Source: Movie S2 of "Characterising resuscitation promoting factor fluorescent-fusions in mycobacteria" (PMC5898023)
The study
Resuscitation promoting factors (Rpfs) are peptidoglycan-cleaving enzymes that help dormant mycobacteria regrow. The authors fuse each of the five Mycobacterium tuberculosis Rpfs to EGFP or mCherry, produce the fusions in the fast-growing relative M. smegmatis mc2 155, and test where they are in the cell and whether they work.

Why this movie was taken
It follows live M. smegmatis producing RpfB with EGFP at its C-terminus, to complement still images of the EGFP fusions. Green is EGFP fluorescence. The fusion is expressed from a plasmid with a tetracycline-inducible promoter, induced before loading and throughout imaging. Cells grow in a microfluidic chamber at 37 °C under a constant flow of medium. Widefield microscope, 63x objective; the methods give one image every 15 min, with z-stacks at 1 µm steps. Single panel, no printed clock; the scale bar length is not stated for the movie. The fusion is identified from the file number and caption only; no label in the frames confirms it.

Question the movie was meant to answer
How is the green fluorescence distributed in the cell over time, and does the cell grow?

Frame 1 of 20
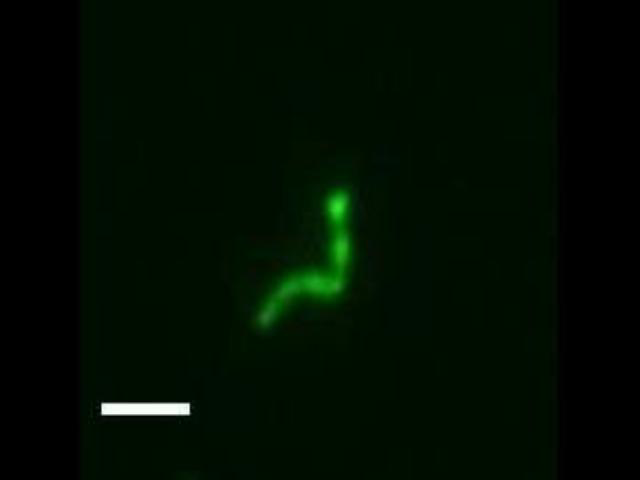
The system is Mycobacterium smegmatis turning out a foreign wall-cutting enzyme, RpfB from M. tuberculosis, with EGFP at its C-terminus. Mycobacteria are known to elongate by inserting new envelope near their poles, and to separate daughters by cutting septal peptidoglycan. RpfB is a predicted lipoprotein whose catalytic domain should act outside the membrane, and in other work it binds the hydrolase RipA and localises to septa. The movie asks where the fusion settles and whether cells making it still grow. EGFP generally folds poorly after unfolded, Sec-type export, so glowing fusion may include protein still inside the cell; fluorescence alone cannot show that the enzyme is exported or active.

At the start, the bacteria are already producing the fusion, as expected after pre-induction. RpfB-EGFP extends along the whole body, with a strong focus at the free pole of one arm, a weaker enrichment midway along that arm, and less signal toward the opposite pole. Widefield blur prevents separating envelope from cytoplasm. The sharp bend between the arms probably marks a division site where two daughters have snapped into a V while still attached, though one bent cell remains possible without a membrane or septum marker. Growth cannot be judged yet.

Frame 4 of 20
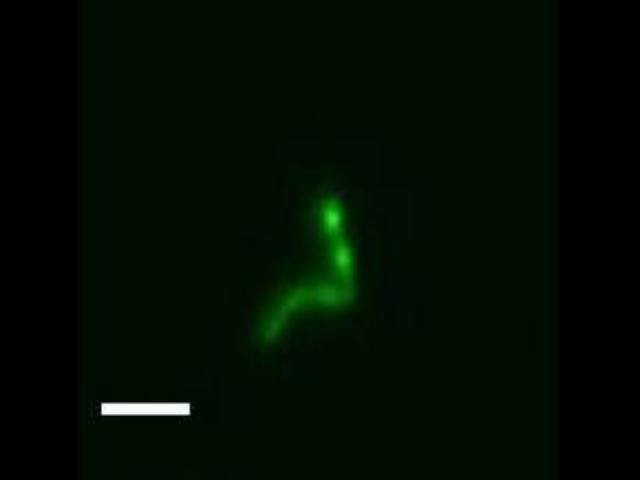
RpfB-EGFP stays in the same arrangement over about 45 minutes, if frames follow the stated 15-minute interval. The subpolar focus persists, and the mid-arm enrichment tightens into a second compact spot. A stable, non-uniform pattern argues against freely diffusing protein alone. The fusion may be held at envelope sites or gathered in aggregates; a septal site is possible for the mid-arm spot, but no septum is visible.

The spacing between the two foci barely changes, so the wall between them shows little elongation, which would also fit growth confined to poles. The other arm may be slightly longer, but its edges have blurred, so that gain is not secure. M. smegmatis cells in microfluidic culture typically divide every two to three hours (PMC5506092), so a healthy cell should show modest lengthening by now; clear growth is not yet demonstrated. That arm also loses fluorescence, most strongly in the half next to the bend, where signal summed across the rod falls by about a fifth while the brighter arm holds steady. Defocus alone would not do that; local dilution, bleaching or turnover of the fusion could. The bend persists, and the arms remain joined.

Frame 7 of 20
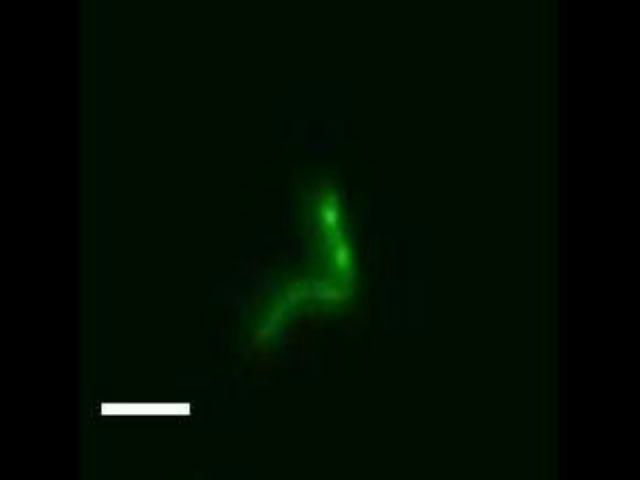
The bacterium keeps RpfB-EGFP anchored at the same two places for another 45 minutes or so, about 90 in all at the stated interval. Both foci hold their order and nearly their spacing along the arm. Such persistence fits fusion held in a slowly changing stretch of envelope or in immobile aggregates; it does not distinguish them. The other arm carries a lower, more even signal even when its outline is sharp, so defocus alone no longer explains its dimness. It probably contains less fusion, or fusion that has not gathered into foci.

Slow growth begins to show. The whole trace lengthens by about 4%, and most of that is already present in the sharp frame 15 minutes before the last, so it is not just blur. Signal now reaches a little farther beyond the subpolar focus, as addition of wall at that pole would produce, and the dimmer arm's outer part also lengthens. The foci dim only now, as a halo broadens around the cell, so focus is a likelier cause than protein loss. The bend persists without visible separation.

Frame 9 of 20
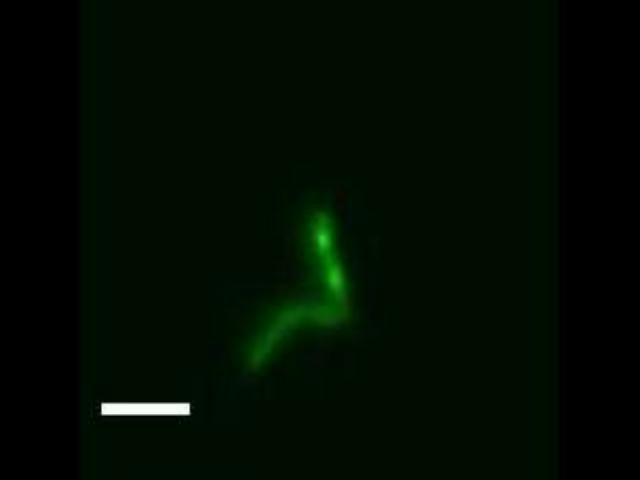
The bacterium adds no more than about 2% to its length over roughly 30 minutes at the stated interval, within the error set by changing focus. The dimmer arm's outer end stays at the same distance from the bend, so that pole shows no measurable elongation here. Signal beyond the subpolar focus persists now that the halo has tightened somewhat, so the earlier gain at that pole was probably not blur. Meanwhile, the foci keep the same spacing, as expected if mycobacterial wall is added mainly near the poles and older sidewall stays put; immobile aggregates would behave similarly.

The foci brighten and then dim without moving along the arm, which fits changing focus better than gain or loss of RpfB-EGFP. No new focus forms at the dimmer arm's end or the bend, so the fusion shows no clear recruitment to either site. The whole cell shifts position with its arms still joined, probably nudged by flow or drift.

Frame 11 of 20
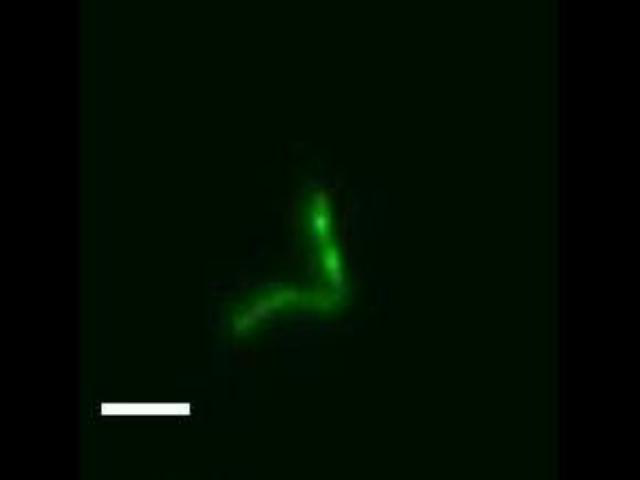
The dimmer half of the bacterium changes posture over about 30 minutes at the stated interval. Its outer part keeps its angle at first, then swings toward the other arm and the curve partway along it flattens, mostly in the last 15 minutes. A shift that abrupt fits mechanical movement, probably an envelope-stiffened rod flexing or rolling under flow or release from surface contact, better than new wall synthesis. The arms stay joined at the bend, so separation is not seen.

The dimmer arm gains at most a few percent, which straightening or tilting could also produce. The brighter arm extends slightly more clearly, by about 7%, with part of the gain beyond the subpolar focus, which fits slow polar growth.

RpfB-EGFP keeps its two foci at nearly constant spacing while the cell shifts, so they travel with the cell body. Their brief sharpening midway is probably focus, with no new recruitment at the bend or dim pole.

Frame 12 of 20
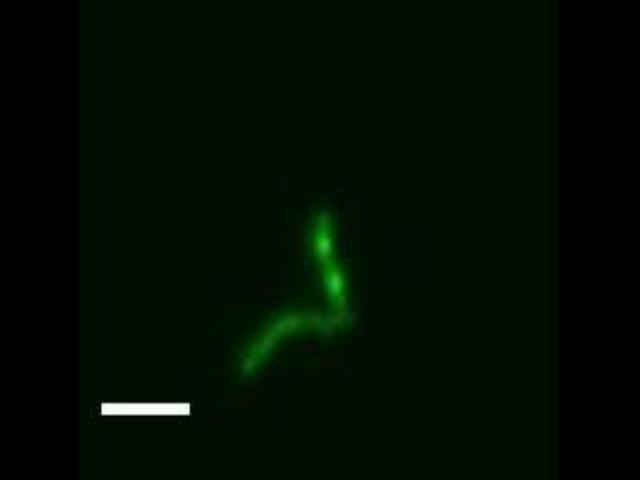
The dimmer half of the bacterium swings back away from the other arm, restoring the curve that had flattened 15 minutes earlier at the stated interval. New wall would not be added and undone that quickly, so this reversal strengthens the mechanical reading. The stiff rod is probably flexing or rolling under flow or against the chamber, and the earlier flattening was a temporary posture.

Both arms now trace about 4–5% longer, though the sharper outline and changed tilt could account for part of this single step. The two RpfB-EGFP foci keep their spacing as the cell shifts, so the fusion still moves as a fixed part of the body. About 165 minutes have passed, longer than a typical division cycle of 2.3 hours in microfluidic culture (PMC5506092), yet the cell is only some 15–20% longer than at the start. It is growing, but slowly, for reasons the movie cannot identify. The stretch next to the bend, once the brighter part of the dimmer arm, is now the fainter part, so fusion has thinned there selectively; the arms stay joined.

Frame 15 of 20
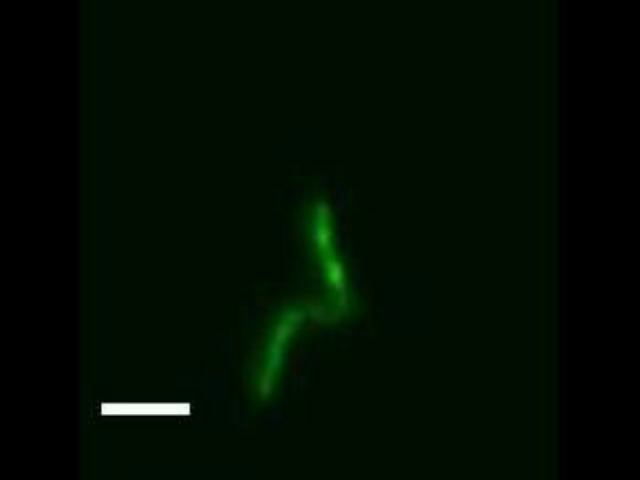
The dimmer half of the bacterium now pivots around a localised hinge partway along its length. Its outer segment stays nearly still for about 30 minutes at the stated interval, then swings roughly 25° farther from the brighter arm within the last 15, turning a gentle curve into a kink. Signal is weak between this kink and the original bend and steps up at the kink, where a septum could separate two compartments with different fusion content. A second division site may have partly given way, since mycobacterial daughters are known to snap apart abruptly while staying attached. Flexing or rolling under flow remains possible, and no septum is visible, so my earlier purely mechanical reading is now less certain. At the original bend, faint signal begins to stick out past the brighter arm, as a daughter pole beside an old division site would.

That arm traces perhaps 10–15% longer than in the last note, mostly late in the interval. This supports slow elongation, although tilt and the changing bend limit confidence. RpfB-EGFP keeps its two foci at constant spacing in the brighter arm. The subpolar focus drops below the mid-arm one and stays there, so it has probably lost fluorescence rather than merely drifted out of focus. Neither bend gathers the fusion.

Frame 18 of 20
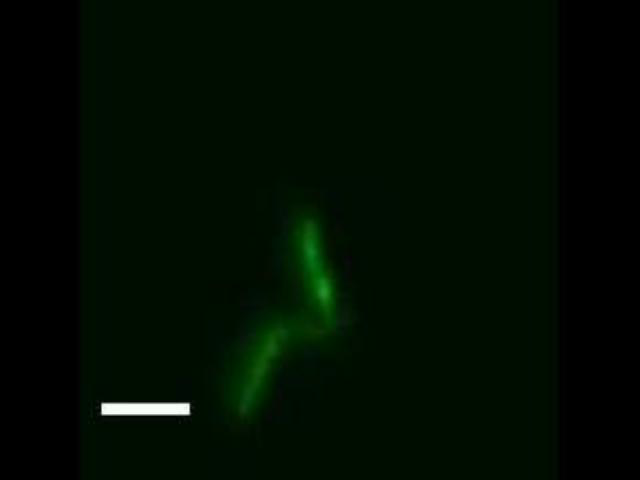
The bacterium holds its new kink for about 45 minutes at the stated interval, whereas the earlier flattening reversed within 15. This persistence favours a lasting hinge, perhaps a second division site that has partly given way, although a rod lodged against the chamber could hold the same posture. The short stretch between kink and bend stays dim. For much of the interval, faint signal at its inner end projects just past the brighter arm, as a daughter pole attached at one edge would. This modestly supports the first bend as a division site, but no septum is visible and the parts remain connected.

Growth within this interval is small: the sharper frames trace the body perhaps 3–5% longer, while the last is too blurred to measure reliably. The earlier gain holds, though. After roughly 255 minutes, longer than a typical division cycle, the cell is about a quarter longer than at the start, so it grows slowly rather than not at all.

RpfB-EGFP keeps both foci in place, without gathering at either bend. The subpolar focus fades, returns in part and fades again, with a wider halo at the end, so focus contributes. But the mid-arm focus weakens too, and signal summed across the brighter arm falls by about a tenth, so that arm is probably also losing or bleaching fusion while the outer segment keeps its level.

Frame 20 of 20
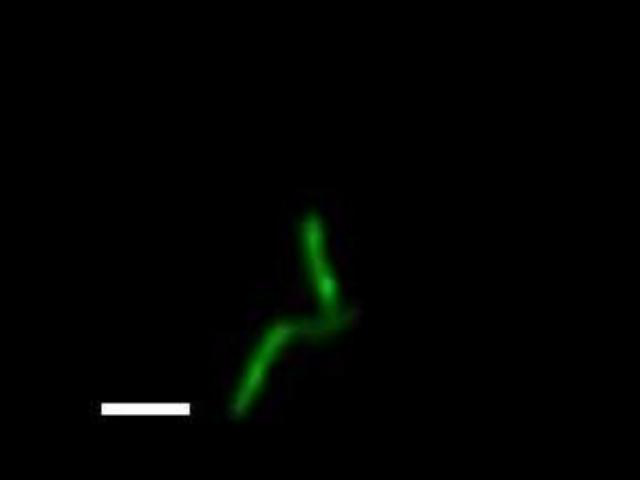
The bacterium ends the movie still joined and holding its posture. Any growth in the last 30 minutes is hard to separate from the return of sharp focus, but the whole body now traces about 35% longer than at the start. At the stated interval, about 285 minutes have passed, enough for two typical division cycles of 2.3 hours (PMC5506092); this cell shows neither doubling nor completed separation. Growth is therefore real but several times slower than usual. Fusion toxicity, light stress or poor health could each explain that.

The dim middle stretch still projects past the brighter arm's end, and now does so most clearly, strengthening the case for a daughter pole attached at one edge of an old division site, though a separate dim cell crossing there is possible. At the kink, signal runs continuously around a rounder corner, then drops sharply, so a septum dividing unequal compartments and a bent, tilted rod both remain plausible.

RpfB-EGFP keeps its mid-arm focus while the subpolar one blends into a diffuse band, without gathering at either bend. Fluorescence is at its weakest in the next-to-last frame, after a gradual decline. The whole cell then brightens as the background darkens, so display or focus changes, rather than new synthesis, probably account for that jump.

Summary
*M. smegmatis* elongates by inserting wall near its poles, then splits daughters by cutting septal peptidoglycan. RpfB-EGFP, induced before imaging, was already present at the start: along the whole body, with a focus at the brighter arm's free pole and an enrichment mid-arm. By 45 minutes (frame 4, at the stated interval) both were compact foci, and they kept nearly constant spacing for most of the movie, as expected for fusion in old sidewall or immobile aggregates.

The cell lengthened slowly: about 4% between frames 4 and 7, 15–20% overall by frame 12 and roughly 35% by 285 minutes. The dimmer arm gained about 40%, mostly in its outer part; the brighter arm gained about 25%, about half of it beyond its subpolar focus. Tilt and blur affect the numbers, but not the direction. The dimmer arm flexed reversibly around 150 minutes, then kinked by 210 and stayed kinked. From about that time a dim end projected past the first bend. No part separated.

Fluorescence fell gradually until frame 19, but unevenly. The stretch next to the bend lost about two thirds of its signal and the brighter arm about two fifths, while the outer segment of the dimmer arm held its level. Frame 20 is displayed differently, so its brightening does not count.

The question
The movie answers partly. Distribution is clear at cell scale: RpfB-EGFP lies along the whole body, unevenly, with two foci in one arm and none in the other, whose inner stretch progressively dims (frames 1, 7, 12, 15). In frame 20 only the mid-arm focus stays distinct. Neither bend gathers fusion, so septal recruitment is not shown, although other work places RpfB at septa (PMC2262848). In the companion movie RpfE-EGFP is spread evenly, so foci are not inevitable with EGFP. Blur prevents separating envelope from cytoplasm, and fluorescence does not prove export or activity.

The cell does grow, but slowly. Its rate, about 0.06 per hour, is roughly a quarter of that reported for single cells in microfluidic culture (PMC5506092), if the stated interval holds. RpfE-mCherry cells in the other companion movie lengthen by about 75–140% over a similar number of frames. That is not a matched control, so one cell cannot show whether the fusion affects growth.

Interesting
The pole grows past its RpfB-EGFP focus. The distance from focus to free pole nearly doubles by frame 15, while focus spacing barely changes. Old wall may retain fusion, or aggregates may stay put; I am fairly confident of the geometry. Pulse-labelling wall with a fluorescent D-amino acid, plus photobleaching the foci, would test this.

The stretch between bend and kink fades while its neighbour beyond the kink does not. Bleaching should affect both alike, so a septum at the kink may separate compartments with different fusion supply or dilution; tilt away from focus could contribute. Confidence is moderate for the fading, low for the septum. Membrane dye would show a septum, and photobleaching one side would test whether the two exchange protein.

A dim end emerges at the first bend. In the RpfE-mCherry movie, attached daughters bend at the division site and then push out similar poles beside each other, so a division site is likely here too; confidence is moderate. A Wag31 or FtsZ reporter would show new poles and septa.

